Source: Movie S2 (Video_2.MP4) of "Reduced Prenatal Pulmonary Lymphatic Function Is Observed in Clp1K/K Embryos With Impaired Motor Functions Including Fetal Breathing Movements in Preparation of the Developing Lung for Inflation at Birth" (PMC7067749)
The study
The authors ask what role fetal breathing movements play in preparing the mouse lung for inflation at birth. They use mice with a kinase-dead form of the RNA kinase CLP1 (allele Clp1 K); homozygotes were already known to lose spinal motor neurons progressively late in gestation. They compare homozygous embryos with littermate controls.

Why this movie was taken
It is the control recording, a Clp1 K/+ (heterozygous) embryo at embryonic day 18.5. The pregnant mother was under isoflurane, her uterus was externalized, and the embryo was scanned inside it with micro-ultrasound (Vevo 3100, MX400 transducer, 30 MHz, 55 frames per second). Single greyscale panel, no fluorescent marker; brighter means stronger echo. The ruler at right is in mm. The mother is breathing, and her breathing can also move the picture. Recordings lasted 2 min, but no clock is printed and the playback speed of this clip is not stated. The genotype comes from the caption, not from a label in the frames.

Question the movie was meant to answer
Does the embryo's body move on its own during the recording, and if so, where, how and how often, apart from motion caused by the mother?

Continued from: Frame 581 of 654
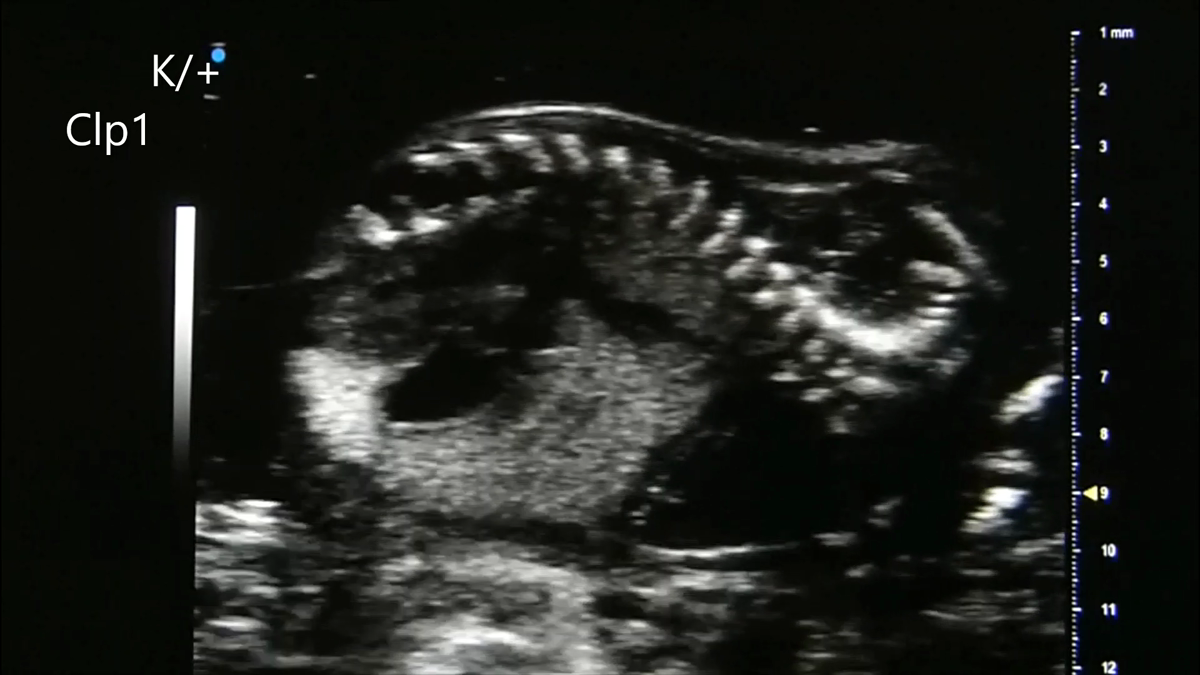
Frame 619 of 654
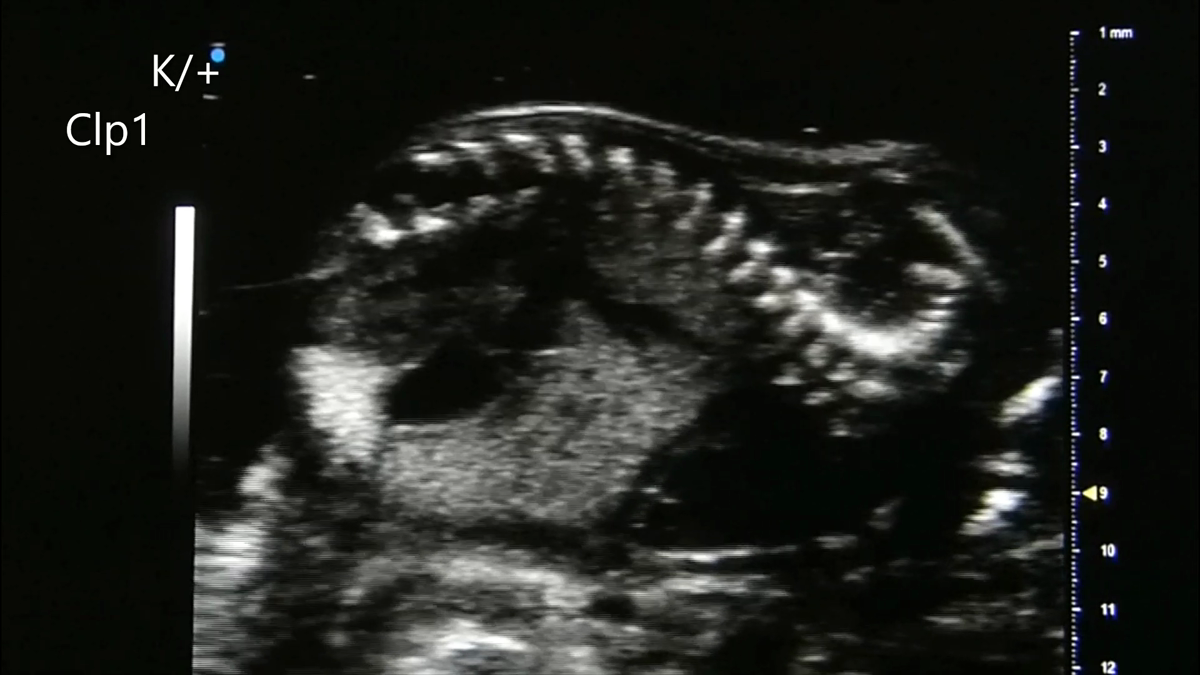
The embryo finishes recoiling from the fourteenth push and then rests in its usual posture, with no trunk, limb or breathing movement that I can identify. By 587 the tissue outside the body wall has dropped its last 0.3 mm or so, and from then to 613 the vertebral and rib echoes, probable liver and echo-poor pocket hold nearly still. The spinal separation of 549 to 562 does not return, so that roll or extension was a single, reversible episode rather than the start of a sustained active bout. Spinal motor output to axial muscle, if it drove the roll, has probably fallen quiet again.

At 619 the outer tissue is smeared and its edge bowed, while the ventral echo, liver edge and spine have barely shifted. Coming some 43 frames after the last push began, this is probably a fifteenth maternal breath starting outside the embryo.

The small projection is back by 587 and brightens slowly during the pause, still most like a tissue fold settling into the plane.

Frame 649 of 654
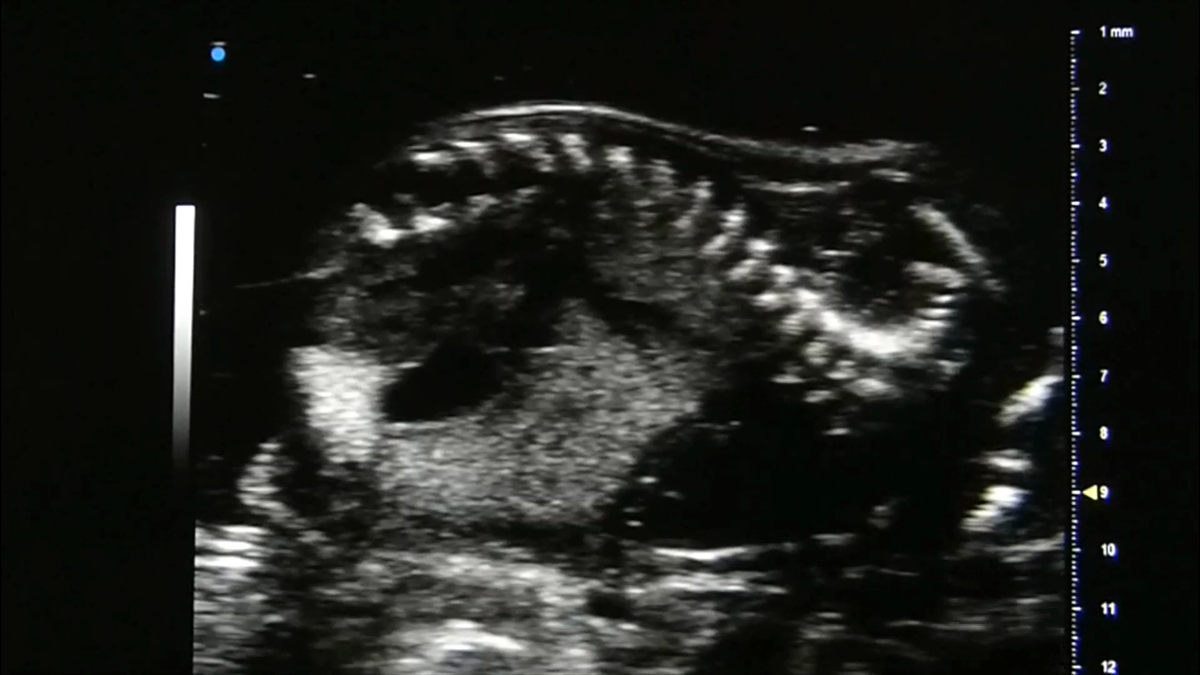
The embryo rides out the fifteenth external push and rests again, with no trunk, limb or breathing movement that I can identify. The crest comes at about 623, with the outside tissue 1.6 mm high, the floor of the echo-poor pocket 0.4 mm, the strong ventral echo 0.3 mm and the lower spine 0.25 mm. At 624 to 625 recoil is under way: the outside tissue is smeared by speed and still high, while the viscera are almost home, the same lag as before. By 629 everything is nearly back, and the vertebral and rib echoes, liver and echo-poor pocket then hold nearly still through 649.

The small projection slowly opens into a taller, thinner crescent while its neighbours stay put, most like a fold or membrane relaxing in fluid, though a moving tip remains possible.

Against fifteen regular pushes, probably maternal breaths, two kinds of movement look fetal: three trunk bends and about ten brief liver slides, probably single diaphragm contractions. Neither recurs in the last two full pauses, so fetal activity here is intermittent, perhaps through isoflurane or normal quiescence.

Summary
A near-term embryo's trunk moves both by external force and by its own muscles, which spinal motor neurons drive. The most frequent motion here is passive. Fifteen brief pushes, one per 42–46 frames (crests near 105, 237, 409 and 577, for example), enter from beneath the embryo. At the crest the tissue outside the body wall rises about 1.5 mm, the probable liver and ventral echo 0.3–0.45 mm, the lower spine 0.2–0.25 mm and the ribs 0.1 mm; recoil takes less than ten frames. This gradient and regularity suit the breathing of an anesthetized mother.

Three times, from about 53, 264 and 545, the trunk bent and rolled within six to eight frames, held, and relaxed, some 26 frames in all. The lower spine moved about 0.5 mm toward the back and as far toward the ribs, and the ventral echo sank 0.3–0.4 mm. About ten times (near 83, 127, 169, 249, 303, 345, 381, 441, 465 and 511) the liver alone slid 0.05–0.1 mm away from the ribs and back. These slides are probably single fetal breaths. I recognized no limb movement.

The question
Yes, probably. The trunk bent three times, 212 and 281 frames apart, each beginning while the tissue outside was almost still. The onsets came about ten frames before a crest, about fifteen before, and ten after, so they do not follow the maternal cycle; the third also reversed before the next push. The liver slides were irregular too, 12 to about 30 frames after a crest, and absent from some pauses. In the companion homozygote recording I found fifteen pushes on much the same cycle and neither kind of movement, although its imaging plane differs and it is only one embryo. A uterine contraction could still bend the trunk, and stomach or gut movement could shift the liver; muscle activity cannot be seen directly. Without a clock I cannot give a firm rate. If frames play one for one at 55 per second, the pushes come about 77 times a minute, near the 75–97 breaths a minute reported for isoflurane-anesthetized mice (PMC4858227). The single plane could miss limbs.

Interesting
First, the liver slides have the direction expected of a diaphragm contraction if the chest lies under the ribs, and the ribs scarcely move with them. I moderately favour isolated fetal breaths. Identify lung and diaphragm in the scan, track the diaphragm directly, and test whether blocking fetal neuromuscular transmission abolishes the slides.

Second, the three trunk bends are strikingly alike in size, direction and duration, and two carried on through a maternal push. That suggests a stereotyped burst of axial motor output; a uterine contraction is the main rival. Record uterine pressure or uterine electrical activity during scanning.

Third, the resting posture does not return exactly to its start. By the end the spine and ventral echo lie about 0.1 mm from where they began, and the cleft between the liver and the tissue near the spine is clearer. This could be lasting reorientation, changed uterine tone or slight drift of the imaging plane; confidence is low. Repeated volumetric scans with fixed landmarks would distinguish them.

